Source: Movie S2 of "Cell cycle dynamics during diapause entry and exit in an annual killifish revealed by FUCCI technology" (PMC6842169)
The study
The authors made transgenic annual killifish (Nothobranchius furzeri) carrying fluorescent cell cycle reporters (FUCCI) and imaged living embryos to follow the cell cycle around diapause, a dormant state. One possible arrest point, diapause I, falls in the dispersed phase, an early stage reached at the end of epiboly.

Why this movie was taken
It is a bright-field view of early development, to set beside the fluorescence movies; it does not depend on reporter signal. There are no fluorescent markers, so colours carry no information. One embryo, in agarose under a stereo microscope, was rotated and cropped from a field of several; parts of neighbours may show. Photographs were taken every 5 min. Printed labels give stage, day and a clock, from "Early Divisions", Day 1, 02:29, to "Dispersed Phase", Day 4, about 13:59 (last frame faded, digits overlapping). The caption mentions only the early dispersed phase, but the file starts earlier. Genotype, temperature for this recording and scale are not stated.

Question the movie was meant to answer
How does the embryo's appearance change over these days, and what, if anything, do its cells do during the dispersed phase?

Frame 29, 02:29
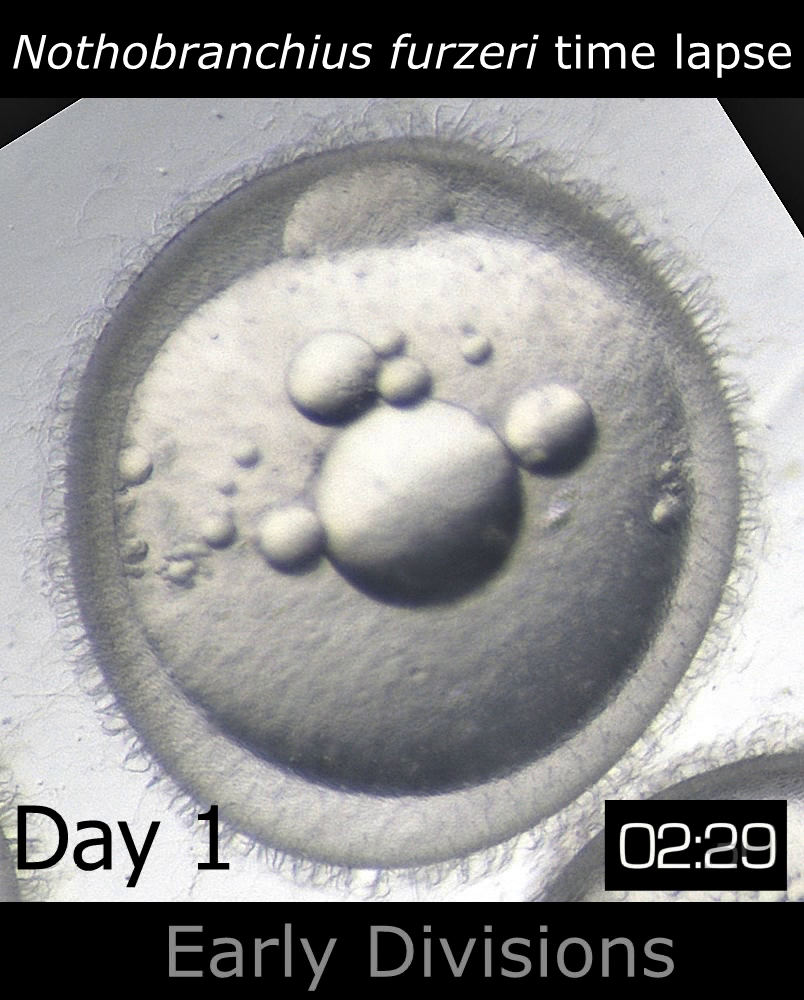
This is a single annual killifish embryo at the very start of development, with its living cytoplasm gathered into a cap, the blastodisc, bulging from one pole of a large yolk. In teleosts only this cap cleaves, while the yolk stays undivided and supplies nutrients. The cap still looks like a smooth dome, and I cannot resolve a cleavage furrow, so it is probably at the one-cell or first-cleavage stage despite the "Early Divisions" label. Lipid droplets, one much larger than the rest, sit in the yolk as energy reserves. A fluid-filled perivitelline space separates the egg from the thick chorion, whose hair-like filaments probably help it stick to substrate and resist drying in seasonal pools.

In annual killifishes, cleavage is known to produce an enveloping layer, a yolk syncytial layer and deep cells. The first two spread over the yolk in epiboly, while the deep cells separate and wander between them, reaggregating only later to build the embryo. Diapause I can halt development in that dispersed phase. Without reporter signal, the movie can show division, spreading and movement, but not cell cycle phase. It therefore asks whether dispersed cells look idle or stay active; at this point no such cells exist yet.

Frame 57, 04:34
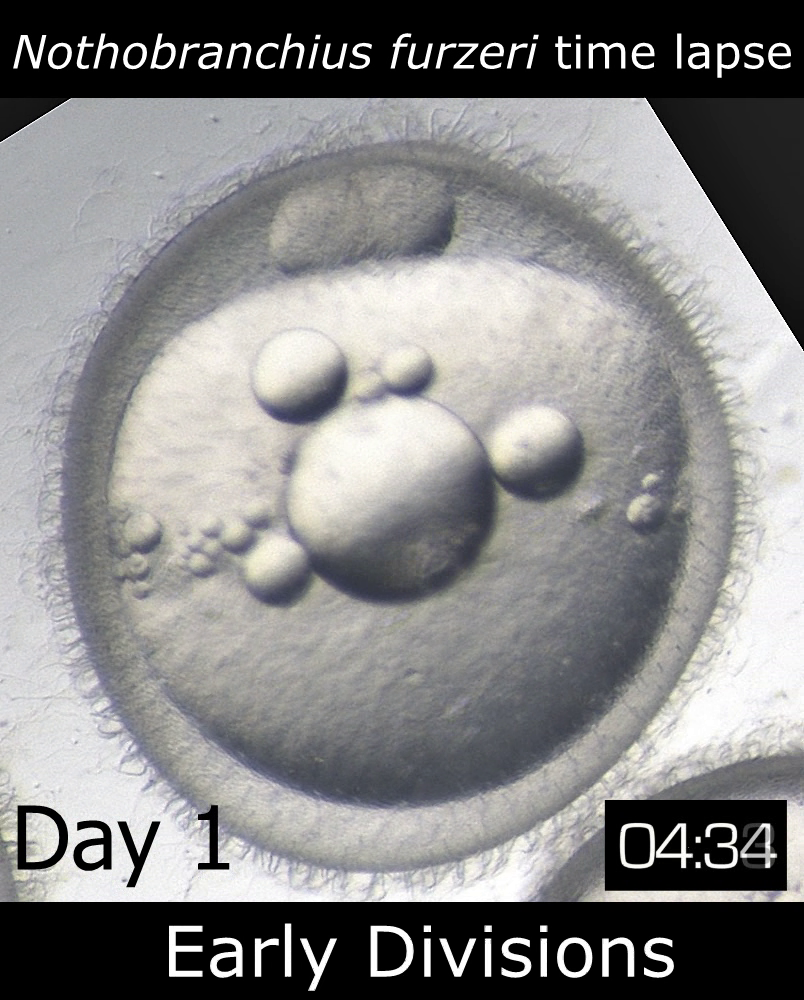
The blastodisc cleaves over this interval, and the living cap becomes two large blastomeres side by side. A shallow notch appears by about 03:09 and is a deep cleft by 03:49, which supports the earlier reading that the cap had not yet visibly divided. Underneath, an actomyosin furrow is probably cutting down between separated chromosome sets, while the yolk stays undivided.

By 04:34 the two blastomeres have broadened and press together, so the cleft is shallower. This is not a reversal of division: in other teleosts, blastomeres round up as they divide, then relax and adhere. Other cells could lie behind these two, so I can't count further divisions from this side view. Two hours with so little visible cleavage fits the slow early cycles reported for annual killifish.

In the yolk, small lipid droplets gather near larger ones, and one disappears beside a large neighbour, probably by coalescing with it.

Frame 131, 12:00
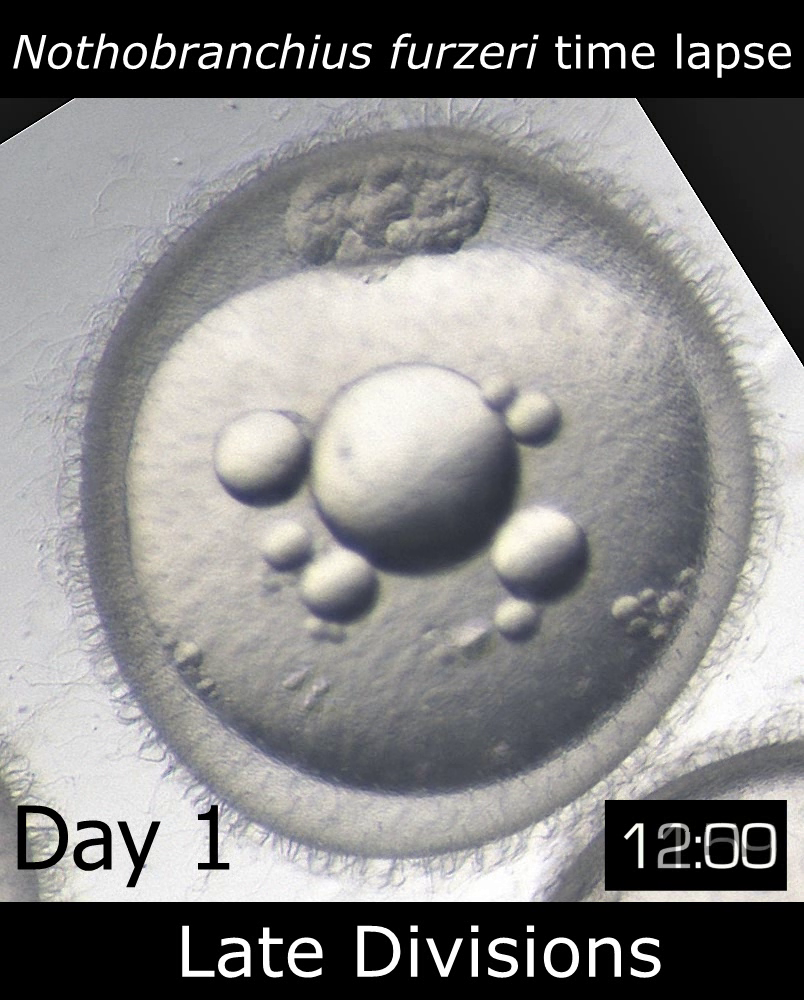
The embryo keeps cleaving in recurring rounds, and the two large blastomeres become a compact mound of many small, rounded cells on the yolk. A furrow line crosses the facing side between about 05:00 and 06:09, many appear by 06:49, separate cells bulge from the cap by 09:34, and by 12:00 they are smaller again, with a dozen or more facing us. The yolk edge just under the cap also puckers briefly at about 06:49, 08:09, 10:00 and 11:34, perhaps because its cortex contracts with each round. That spacing of roughly one and a half to two hours fits the cycle of about 106 min reported for this species (PMC4177712). The mound is only slightly larger than before, so the cells are partitioning cytoplasm already there rather than growing. Maternal RNAs and proteins probably drive these divisions. Epiboly has not begun, and I cannot yet tell enveloping-layer cells from deep cells.

Around the largest lipid droplet, smaller ones slide away from the cap and change neighbours, so this is not simply the whole egg turning. Several tiny droplets give way to fewer, larger ones, supporting coalescence.

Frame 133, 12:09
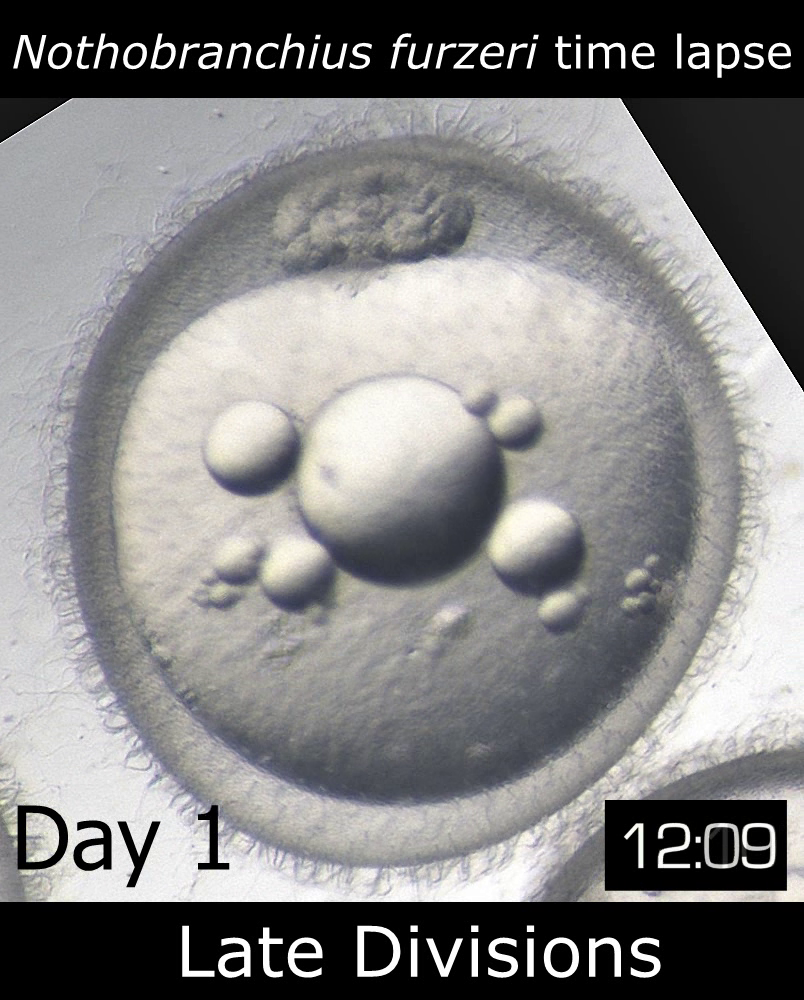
The blastomeres have probably completed another round of cleavage in much of the mound. Its surface goes from coarse, rounded lobes to finer, closely packed bumps within about nine minutes, while its outline stays almost the same size. The yolk edge under the cap is puckered again, as in earlier rounds, which favours a real division over a small focus change. In this species the first five divisions run in step and synchrony then loosens (PMC4177712); this is probably about the sixth, so many cells could still furrow together. I cannot follow individual furrows. The cells remain at one pole, with no sign of epiboly.

The whole field, including the neighbouring egg, jumps between these two frames, so the dish was probably disturbed. Relative to the chorion the largest lipid droplet hardly moves, while flanking droplets slip outward and back toward the cap. A brief tilt or shake of a fluid yolk would do this, so the rearrangement says little about steady yolk flow. I see no clear new coalescence.

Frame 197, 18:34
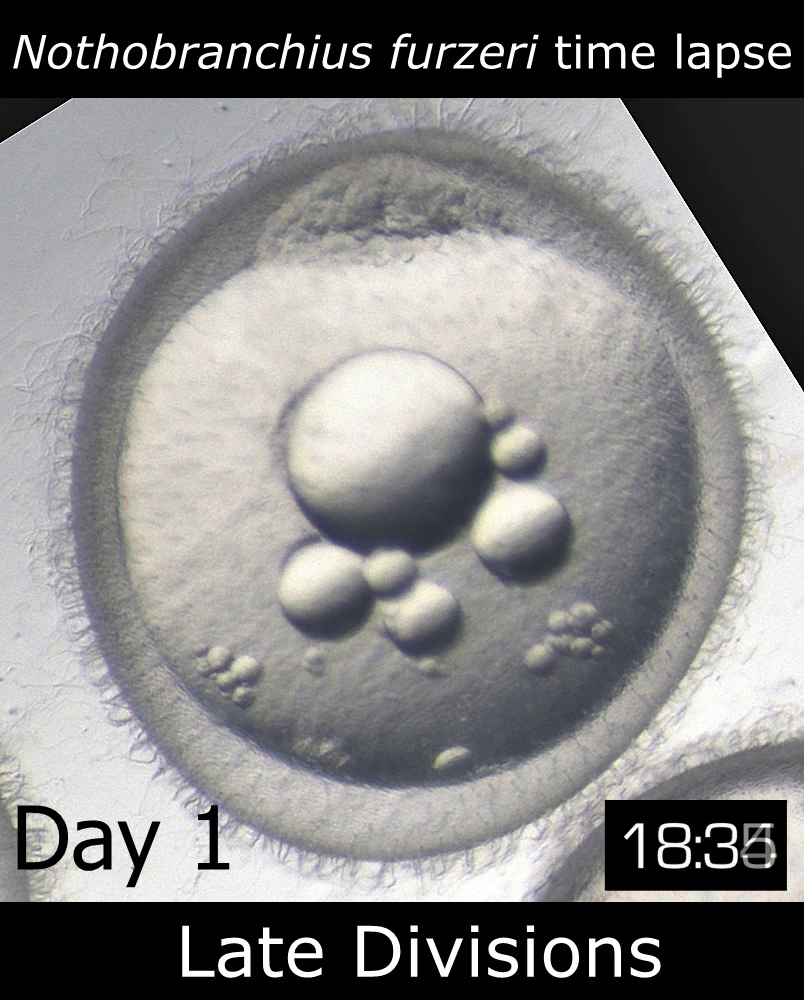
The embryo is moving from a mound of blastomeres toward a blastula. Its cells have divided further, and the blastoderm now sits lower and broader on the yolk. The lobes alternate between coarser and finer until about 14:19, and the yolk edge under the cap puckers again at about 13:49 and 15:35, so rounds of cleavage probably continue at a similar pace. Finer grain prevails from about 15:25. From 16:34 the cap widens, and by 18:34 it is lens-shaped, with a tapered margin and a smoother outer contour over its grainy cells.

Stronger adhesion among smaller cells and to the yolk probably drives this flattening. The smooth contour may be the enveloping layer taking shape, but I cannot resolve its cells or a yolk syncytial layer. The margin remains near the animal pole, so this is not clear epiboly.

In the yolk, a large lipid droplet slides around the largest one toward the vegetal side. Small droplets also gather in clusters, where many stay separate for hours, so contact alone does not ensure coalescence.

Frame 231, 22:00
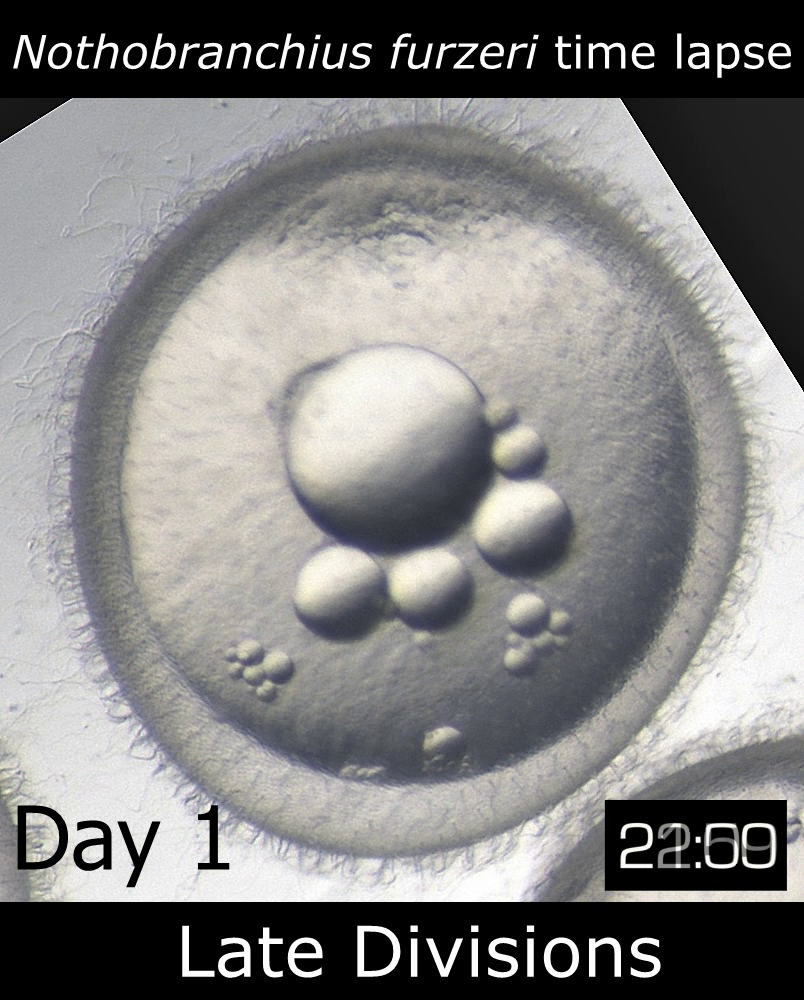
The blastoderm keeps flattening and now hugs the yolk as a thin, curved cap. Its thick lens thins gradually, and the yolk beneath it rounds up, so the shoulder at the margin fades. Cells are probably adhering more closely and spreading under an enveloping layer; in zebrafish, a similar fit between blastoderm and yolk comes with doming, just before or at the start of epiboly. From about 20:00 the sharp lower edge becomes ragged and grainy, perhaps because marginal cells are loosening or an underlying syncytial layer is forming, but neither is resolved. No margin clearly advances toward the vegetal pole, and cells are too small to count divisions.

In the yolk, coalescence continues: a larger droplet replaces small neighbours in one cluster by 21:00, and a droplet bridging two larger ones disappears between 21:24 and 22:00, leaving them side by side. Both vegetal clusters also drift inward toward the big droplets, probably by buoyancy or slow yolk flow.

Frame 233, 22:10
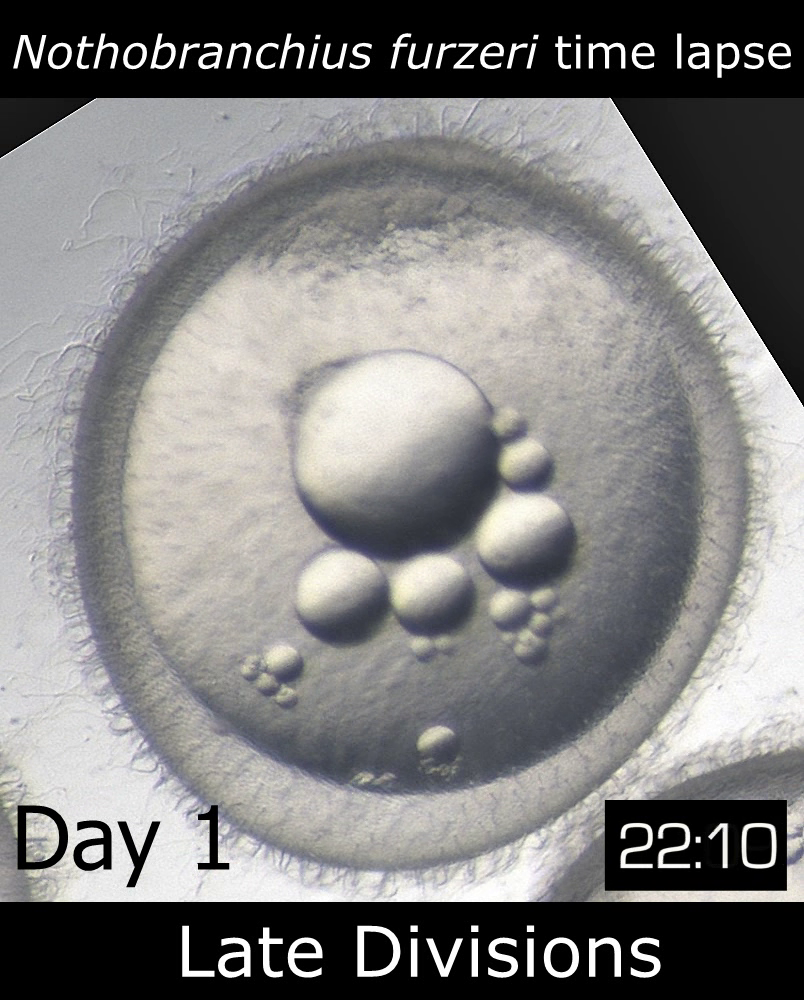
The blastoderm stays a thin cap at the animal pole, and I see no convincing spread over these ten minutes. The whole field, including the chorion and neighbouring egg, jumps by the same amount, so the margin's apparent move toward the vegetal pole is a disturbance of the sample or camera, not epiboly. Its coarse patches give way to a finer, more even grain along the ragged lower edge. Marginal cells could be rearranging or finishing a division, but I cannot resolve them, and a small focus change would look similar.

In the yolk, the lipid droplets do move relative to the chorion. The largest slips by about 4% of its diameter, and both vegetal clusters shift inward; one now nearly touches a large droplet while its members remain separate. A tilt or shake during the jump could have moved them, so this step is weak evidence for buoyancy or flow. That the clustered droplets stay separate still shows coalescence is a slower step, probably depending on the surface films between them giving way.

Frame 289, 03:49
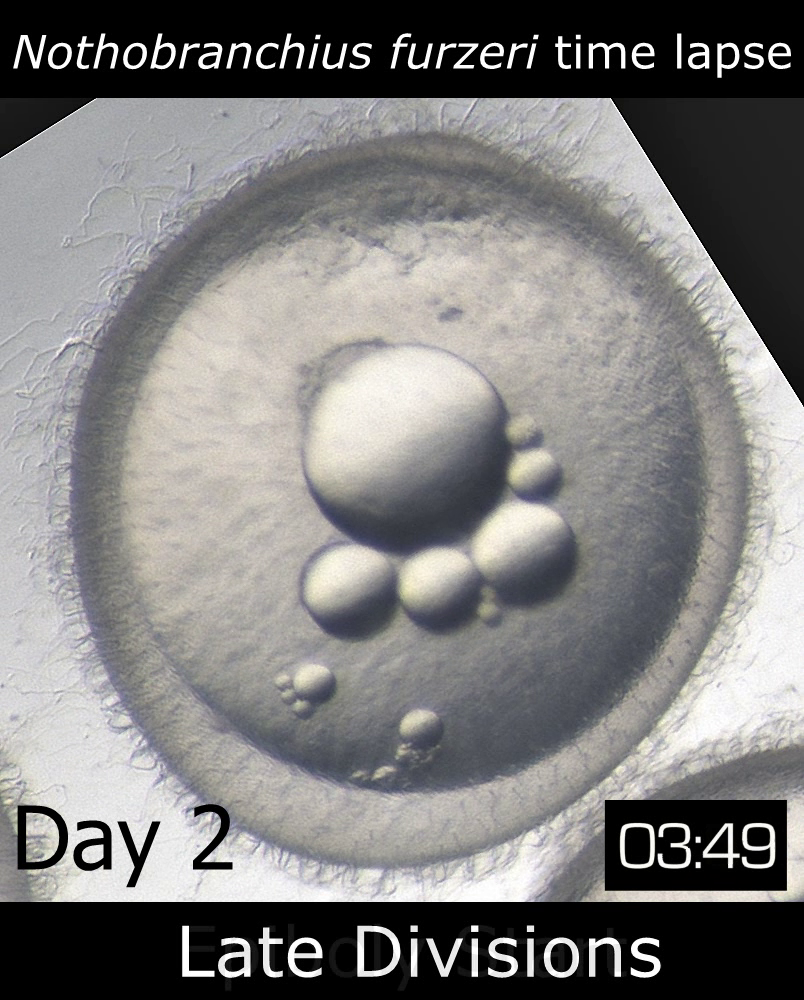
The embryo is at the brink of epiboly, with its blastoderm still thinning over the animal pole but no continuous margin clearly advancing. The cap's dense grain gives way to a paler, patchier lower border, consistent with cells spreading or loosening there. By 02:59 a small dark patch lies on the yolk beyond that border, and it persists at 03:49. It could be a few cells, a local part of the margin or yolk material, so it is not proof of migrating deep cells. The enveloping and yolk syncytial layers, which drive epiboly in other teleosts, remain unresolved here, and the caption is only beginning to change to the epiboly stage.

In the yolk, coalescence comes in a burst: the cluster beside the large droplet shrinks from several members to about one between 22:59 and 00:09, probably by merging with each other and with that droplet, which looks slightly larger by 03:49. The remnant then joins neighbouring small droplets, and these also dwindle. Other clusters persist, so how long contact lasts before fusion varies widely.

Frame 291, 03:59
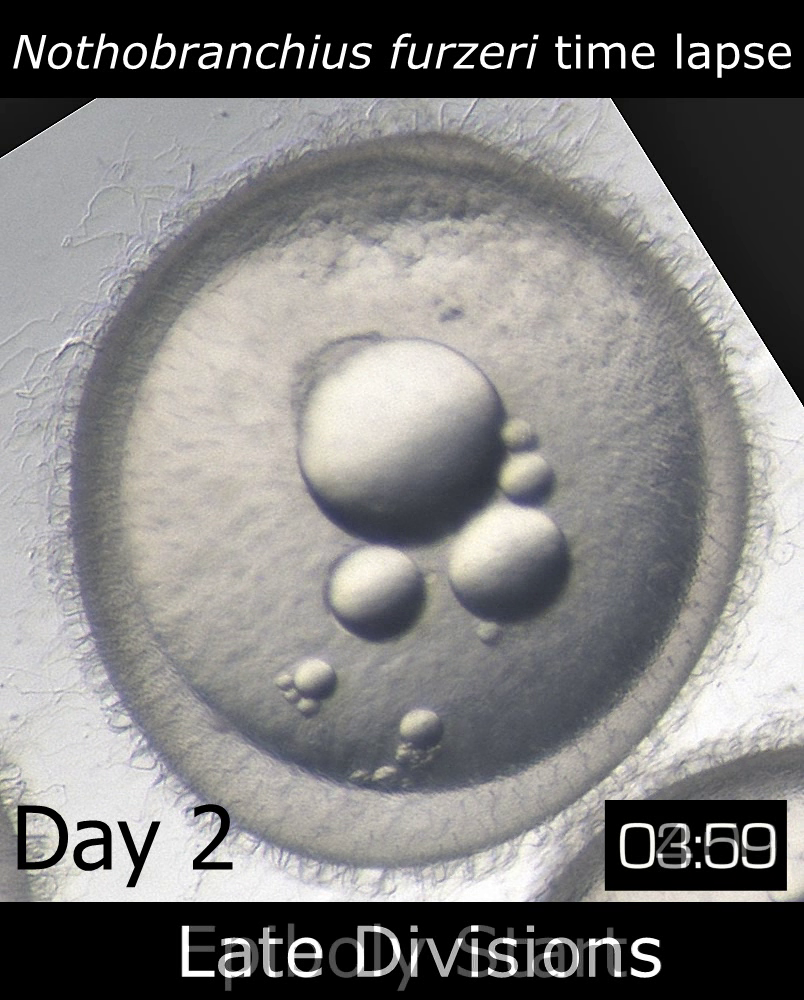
The yolk's lipid stores consolidate further as two large neighbouring droplets fuse within ten minutes. The middle of the three droplets flanking the largest disappears, and its neighbour widens by about 15%, close to what adding the two volumes predicts. The third flanking droplet barely changes size, so it probably took up little or none of the lipid. Once the film between the two droplets gave way, surface tension would have rounded the product quickly. The third droplet then slides toward the vacated space and the largest shifts slightly, while the vegetal clusters stay almost still, so this is local rearrangement rather than the egg turning.

At the blastoderm's lower border, rounded bumps that are probably cells now stand out more clearly, consistent with loosening or rounding up, though a small focus change could contribute. The dark patch beyond it stays put, giving no support for migrating deep cells. No margin measurably advances, so epiboly is still not demonstrated, even as its caption fades in.

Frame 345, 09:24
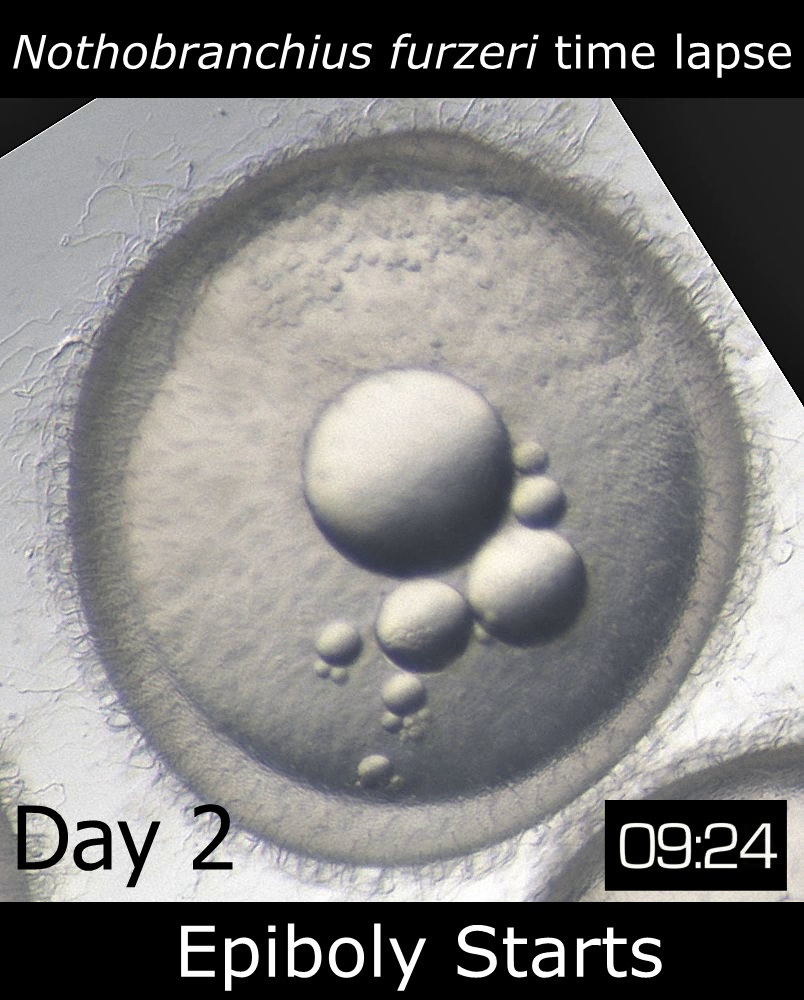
The blastoderm now appears to be entering epiboly, spreading as a thinner cap from the animal pole. Until about 06:34 its lower border stays ragged, then a faint curved margin emerges on one flank and is clearer by 09:24, farther toward the equator, with a weaker counterpart on the other. The whole egg could have rolled slightly inside the chorion, but that would not explain the thinning. In other teleosts, the enveloping layer and yolk syncytial layer pull this edge forward; neither is resolved here.

Behind the margin, dense grain opens into separate rounded bumps, probably deep cells loosening in the thinning cap. I cannot follow individual cells, so this is not yet evidence of wandering, and I lose the dark patch among the new texture.

In the yolk, two large droplets touch by 04:59 yet remain separate for over four hours. Vegetal clusters converge on the large droplets as the largest shifts toward them, consistent with buoyancy gathering lipid at the yolk's uppermost point, though yolk flow remains possible.

